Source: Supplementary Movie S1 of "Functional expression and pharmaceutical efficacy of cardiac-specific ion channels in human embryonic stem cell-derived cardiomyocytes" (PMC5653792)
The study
The authors differentiate human embryonic stem cells (line H9) towards cardiomyocytes in culture, using small molecules that modulate Wnt signalling (CHIR99021, then IWP2). They enrich the cardiomyocytes with glucose-free medium containing lactate, then examine markers, ion channels and drug responses to assess the cells for drug testing.

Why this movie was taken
It is part of the basic description of the differentiated culture after lactate selection, before the electrical recordings. It is a single panel of living cells in transmitted light (phase-contrast appearance; the optics are not stated). No fluorescent marker or test drug is mentioned for it. The supplied caption gives only the movie's name; its content is inferred from where the text cites it. The exact culture day, frame interval, playback speed and scale are not given, and no clock or scale bar is visible in the first and last frames. The paper does not identify individual structures in the field.

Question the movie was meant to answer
What, if any, activity do the cells show on their own after selection, where in the field, and with what pattern over time?

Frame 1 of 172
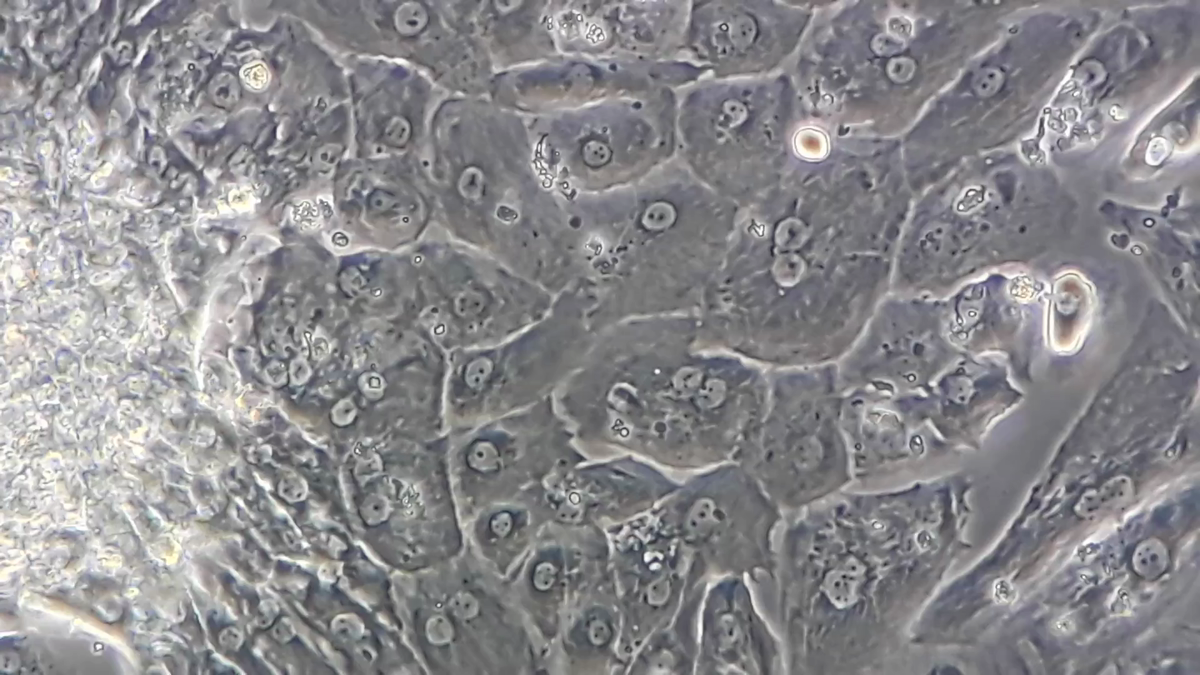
This culture is a sheet of cells derived from human embryonic stem cells, pushed toward the cardiac lineage by activating and then inhibiting Wnt signalling. Glucose-free lactate medium then favours cardiomyocytes, which can oxidise lactate in their mitochondria while glycolysis-dependent cells starve. Immature cardiomyocytes are known to pace themselves: membrane currents and calcium cycling bring the cell to threshold, calcium enters and triggers release from the sarcoplasmic reticulum, and calcium binding to troponin lets myosin pull on actin. Gap junctions can spread each action potential, so coupled cells shorten almost together. The movie asks whether such unprompted beating occurs, where, and how regularly.

Two tissue arrangements meet here. A crowded, probably multilayered mass scatters light so strongly that its cells cannot be separated, and elongated cells fan out from its edge. Beyond it, large cells spread into a thin, nearly confluent sheet with a cell-free gap; their nuclei show clear nucleoli, some cells appear binucleate, and many hold granules or vacuoles near the nucleus. A few rounded, refractile cells are probably dying or detaching. Shape alone does not tell cardiomyocytes from surviving non-muscle cells, and one frame cannot reveal whether any cell is contracting or resting.

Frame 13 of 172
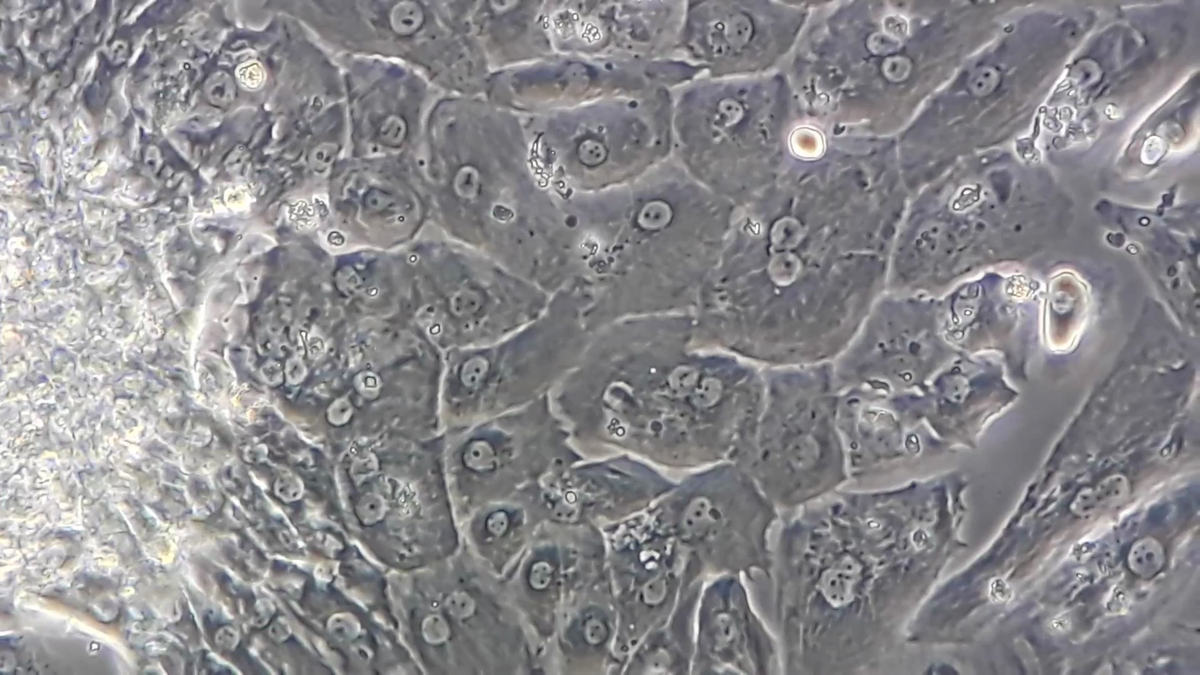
No cell visibly contracts over this interval. Nuclei, perinuclear granules, cell borders and the edge of the dense mass keep their spacing. The whole field shifts slightly together, including the rounded cells and the cell-free gap, so this is movement of the view rather than shortening; a beat would pull some cells toward a contracting region while others stretched or stayed put.

The quiet fits two states that these frames cannot separate. Any cardiomyocytes here may be in diastole: in such cells, SERCA and the sodium-calcium exchanger keep cytosolic calcium low, tropomyosin blocks myosin-binding sites on actin, and pacemaker currents slowly depolarise the membrane. If the film runs near ordinary video rate, twelve frames would cover well under a second, shorter than the usual pause between beats in human stem-cell-derived cardiomyocytes. Alternatively, some or all of these cells may be non-contractile. The flat sheet gives no sign of muscle identity yet.

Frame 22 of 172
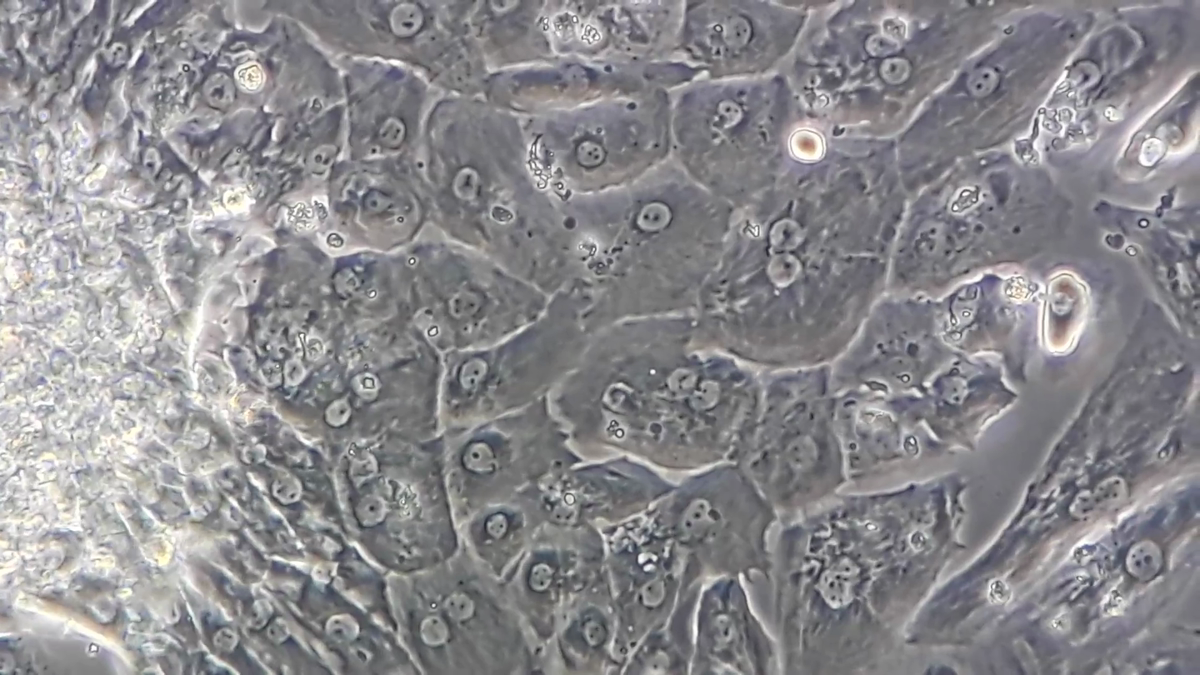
The culture rests for most of this interval and then, in its last two frames, begins to contract. The cell with paired nuclei above the upper binucleate cell, a granule-rich cell bordering the gap and cells across the gap all roughen within about two frames of one another, after a long stretch with no change. Their borders stay almost in place. The upper and central binucleate cells have barely started.

The dense mass joins in at the same moment. Its opposite margins begin to move toward each other, with elongated cells and nuclei below it drawn inward and cells above it drawn down. A shift of the whole view cannot bring two margins together, so this is local shortening, small as it still is.

Onsets this close, in cells far apart and on both sides of a gap, suggest one electrical trigger rather than separate pacing. Depolarisation has probably let calcium in and freed actin for myosin, but neither voltage nor calcium is reported here. Relaxation has yet to show that this is a beat.

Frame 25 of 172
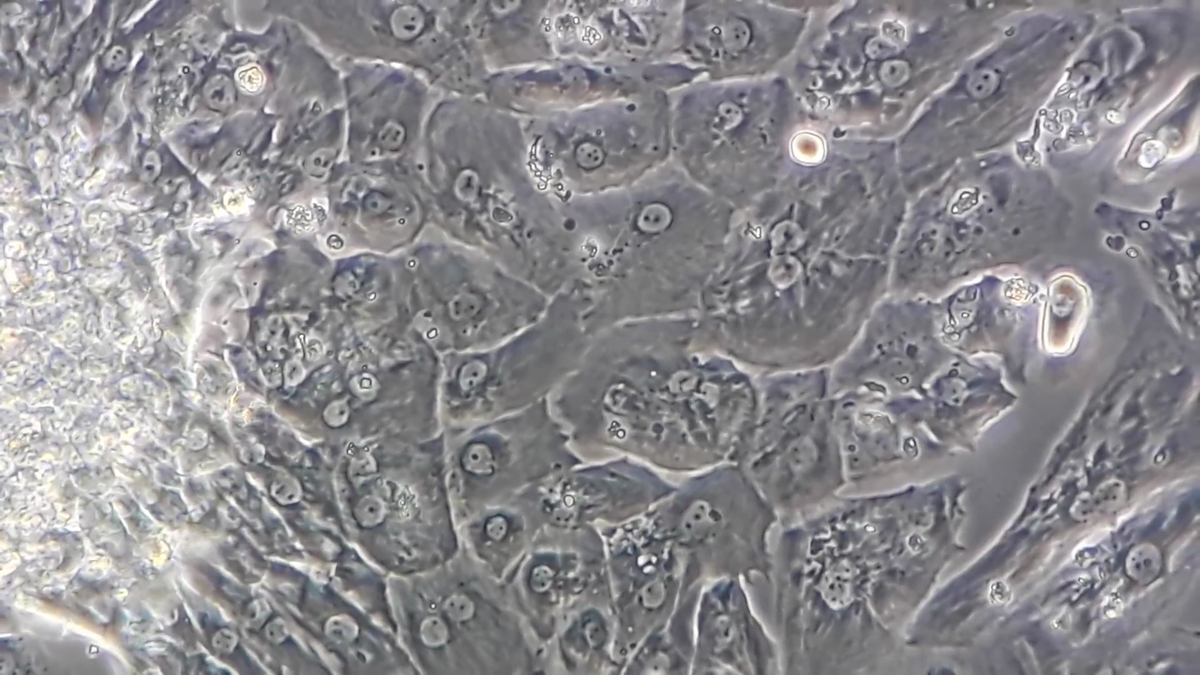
The contraction spreads through the culture and quickly gains strength. The cells that began first already reach well over half of their final wrinkling, and the central binucleate cell now crumples around its paired nuclei. The upper binucleate cell, which started almost as early, folds only weakly, so it develops tension more slowly than its neighbours. Cell borders barely move: shortening myofibrils probably crumple the interior while junctions and adhesions hold its edges.

The dense mass shortens strongly over the same frames. Its upper and lower margins close on each other steadily, already by about a sixth of a nuclear diameter. The mass, or the cells anchored around it, therefore pulls inward in near step with the sheet. The rounded cells shift too, but they sit on contracting neighbours and are carried by them, so they are poor fixed markers.

My doubt about whether flat cells are contractile now eases: many are probably cardiomyocytes. Calcium has probably risen in all these cells within a few frames, which fits excitation spread through gap junctions, although coupling is not tested. Relaxation has not begun.

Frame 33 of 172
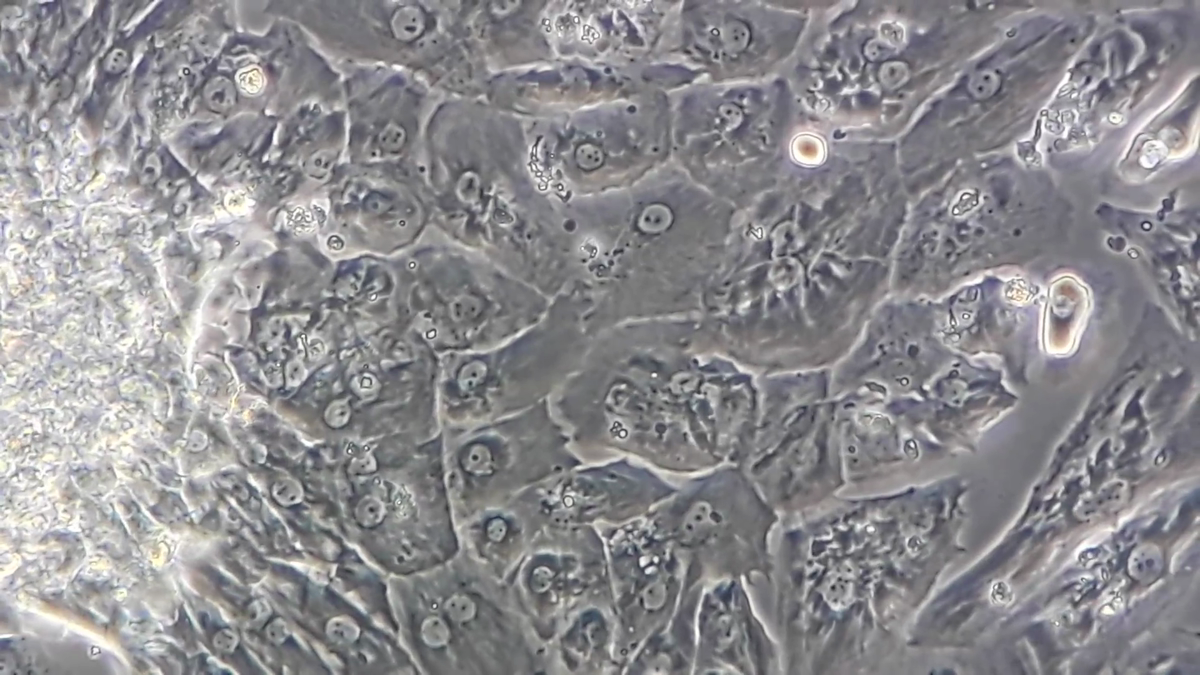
Most cells of the flat sheet now reach full shortening, while the upper binucleate cell is still building. In that cell the cytoplasm gathers into ridges radiating from the nuclei and crossing their outlines, and it continues to fold as the interval ends. The cell with paired nuclei above it, a neighbour nearer the dense mass and cells across the cell-free gap have already levelled off. Cells thus share a trigger time more closely than a time to peak, perhaps because calcium release or myofibril content differs.

The adjoining smooth cell keeps a flat cytoplasm and a sharply outlined nucleus, so neither focus nor compression easily explains the difference. It may be non-muscle, or have few myofibrils.

The dense mass draws in a little further and then holds, its opposite margins closer by about a quarter of a nuclear diameter than at rest. No recoil appears there. Cross-bridges probably keep cycling while calcium remains raised, with adhesions carrying the load. One full beat is still unseen.

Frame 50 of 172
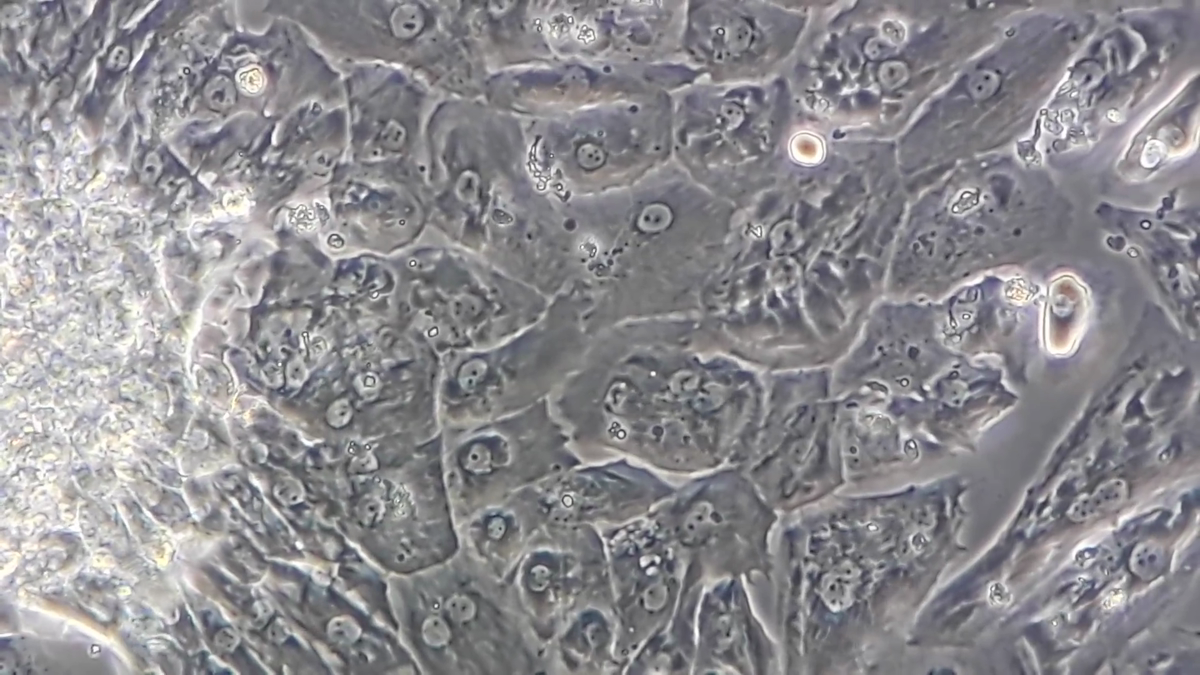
The contracting cells fall out of step: some begin to relax while others are still tightening. The granule-rich cell bordering the gap eases first, cells across the gap follow, and the central binucleate cell then flattens quickly, about half relaxed by the end. The upper binucleate cell keeps gathering deeper and longer ridges through most of the interval and only levels off in the last few frames.

A triangular cell between the smooth cell and the sheet cells bordering the dense mass develops folds only now, well after the others began. That delay is long beside the few-frame spread of the first onsets. It may contract slowly, or be compressed passively as its neighbours pull.

The mass stays drawn in for most of the interval, then starts to let its margins apart near the end. Probably SERCA and the sodium-calcium exchanger are lowering cytosolic calcium at different rates, and cross-bridges detach first where it falls soonest. Wrinkling followed by smoothing makes a beat more likely than a lasting contracture, but the cycle is not yet complete.

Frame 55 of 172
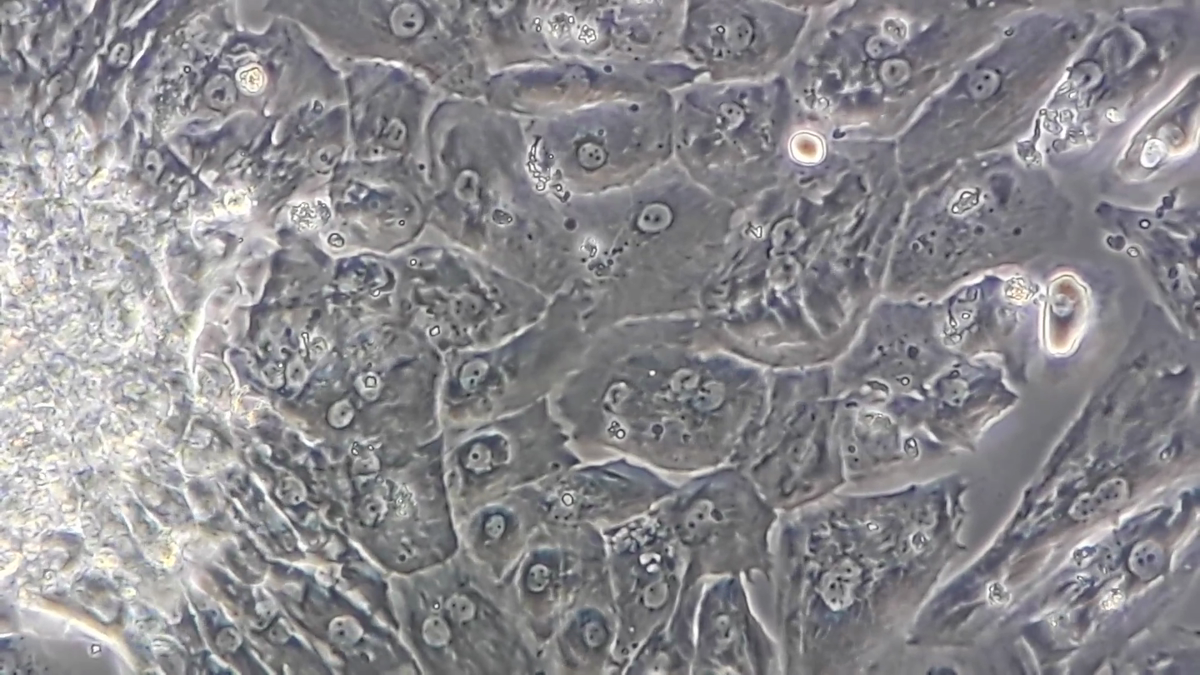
The dense mass releases most of its pull in these few frames. Its opposite margins, still drawn well in at the start, move most of the way back to their resting separation: elongated cells below it slide outward while cells along its upper margin move the other way. Movement in opposite directions on two sides means that the mass, or its surrounding anchored cells, had been pulling inward and is now yielding.

The flat sheet relaxes less uniformly. The cell with paired nuclei above the upper binucleate cell smooths by about half, and the central binucleate cell is flat. In the lagging upper binucleate cell the ridges only begin to lose depth. The triangular cell near the mass is still near its most folded. Cell borders stay in place throughout.

Cross-bridges are probably detaching as calcium falls, with elastic structures restoring shape, but each cell follows its own schedule: calcium removal or myofibril content may differ. No new shortening wave interrupts this, which favours one beat over lasting contracture; rhythm needs a second.

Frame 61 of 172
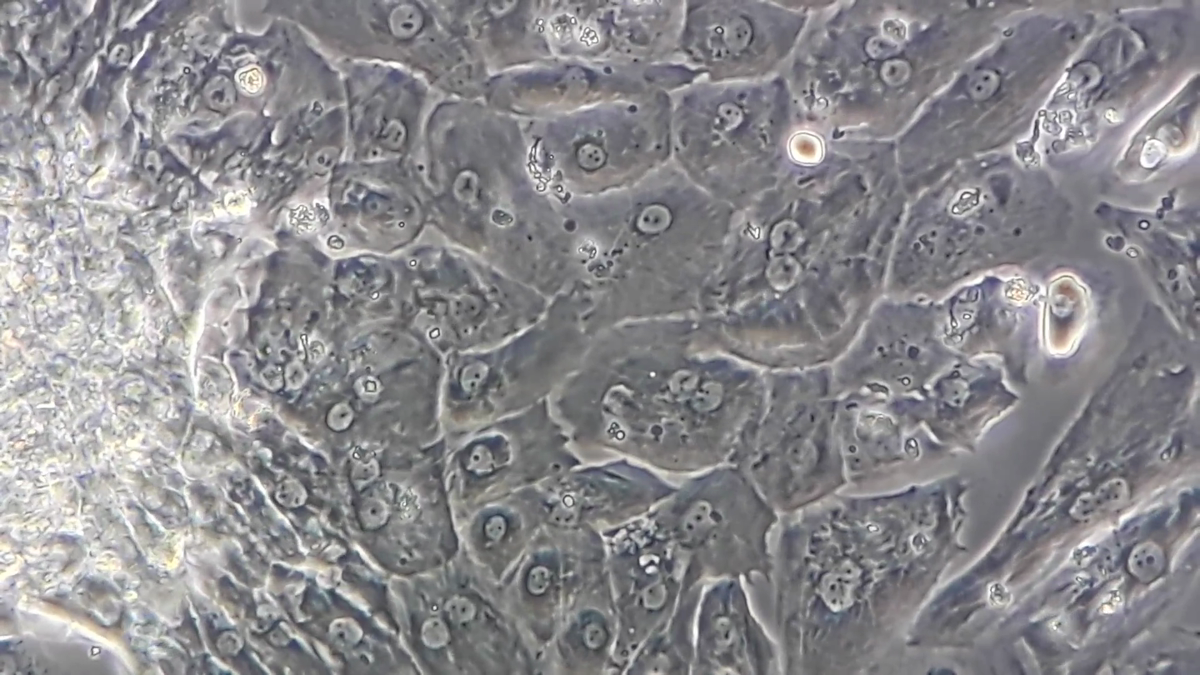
The upper binucleate cell now nearly finishes relaxing, bringing the first visible contraction cycle close to completion. Its ridges fade within a few frames, much faster than they had formed, until both nuclei stand out in almost flat cytoplasm, with a few folds left along the lower edge. Its borders stay put, so the interior is probably being drawn flat against intact junctions and adhesions as calcium falls and cross-bridges detach. Wrinkling that reverses this fully argues strongly against lasting contracture or injury.

The margin of the dense mass does not stop at its resting place. Elongated cells below it slide outward past that position by about a tenth of a nuclear diameter. The triangular cell and others near the mass are still folded as it lets go, so they may briefly drag the slack margin toward themselves; elastic rebound could add to this. That cell then starts to smooth as well. The lag between cells shows uneven relaxation, but regular beating still needs a second contraction.

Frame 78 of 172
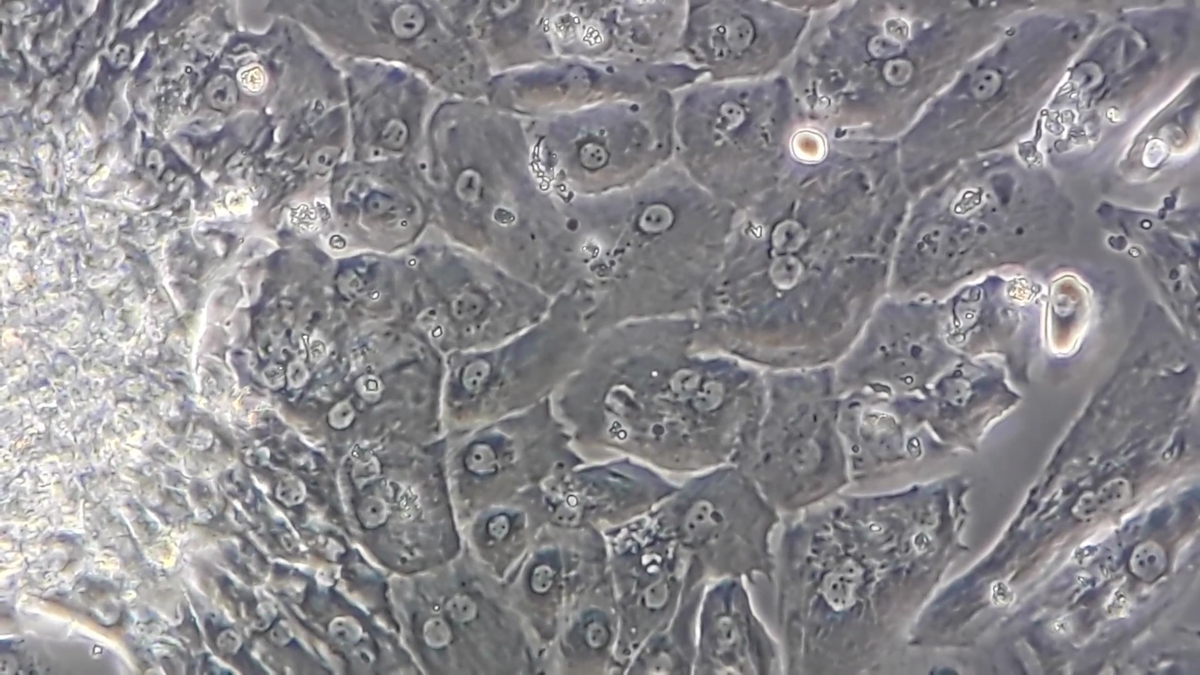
The culture finishes its first visible contraction cycle and settles into a rest-like phase. In the upper binucleate cell, the last folds along the lower edge flatten. The triangular cell near the dense mass, among the last to fold, loses most of its wrinkles early in the interval, and its nucleus becomes distinct. These cells probably have low calcium again and few attached cross-bridges. The central binucleate cell, already smooth, does not wrinkle again, so there is no second beat yet.

At the lower margin of the mass, elongated cells move back inward. This resembles the start of a contraction in direction, but it only returns them from their outward overshoot to the place they held before the beat, and there they stop. It keeps pace with the smoothing of the late-relaxing cells nearby, which fits those cells giving up a last outward tug rather than the mass pulling again. The separation of the mass margins also comes back to its resting value, so the beat leaves no lasting distortion.

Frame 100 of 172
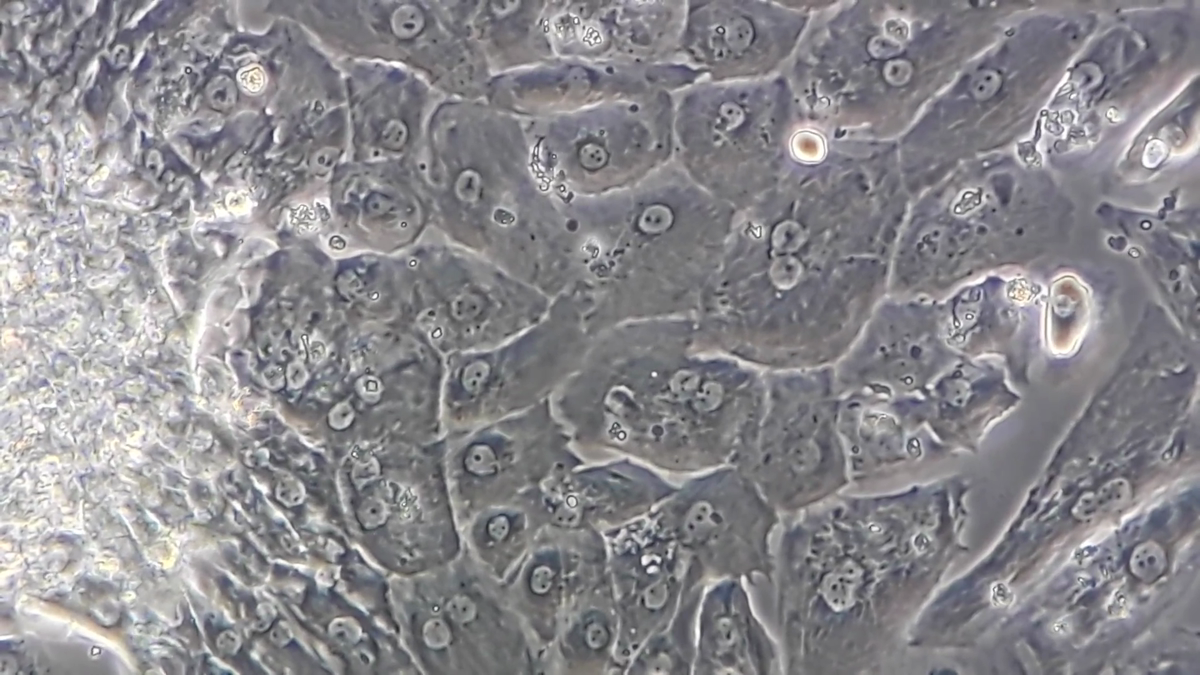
The culture rests through this interval: neither the flat sheet nor the margin of the dense mass starts a second contraction. The binucleate cells that wrinkled earlier keep smooth cytoplasm and clearly outlined nuclei. Beside the cell-free gap, where a free edge should yield easily to shortening, cell borders and granule clusters hold their places. The elongated cells by the mass stay where they settled after the beat.

This is probably diastole, with calcium low and few cross-bridges attached. Pacemaker currents may be depolarising some cells toward threshold, but that would be invisible here. More than 70 frames have passed since the first shortening began without a repeat, so any rhythm has a longer period than that. A single isolated contraction remains possible.

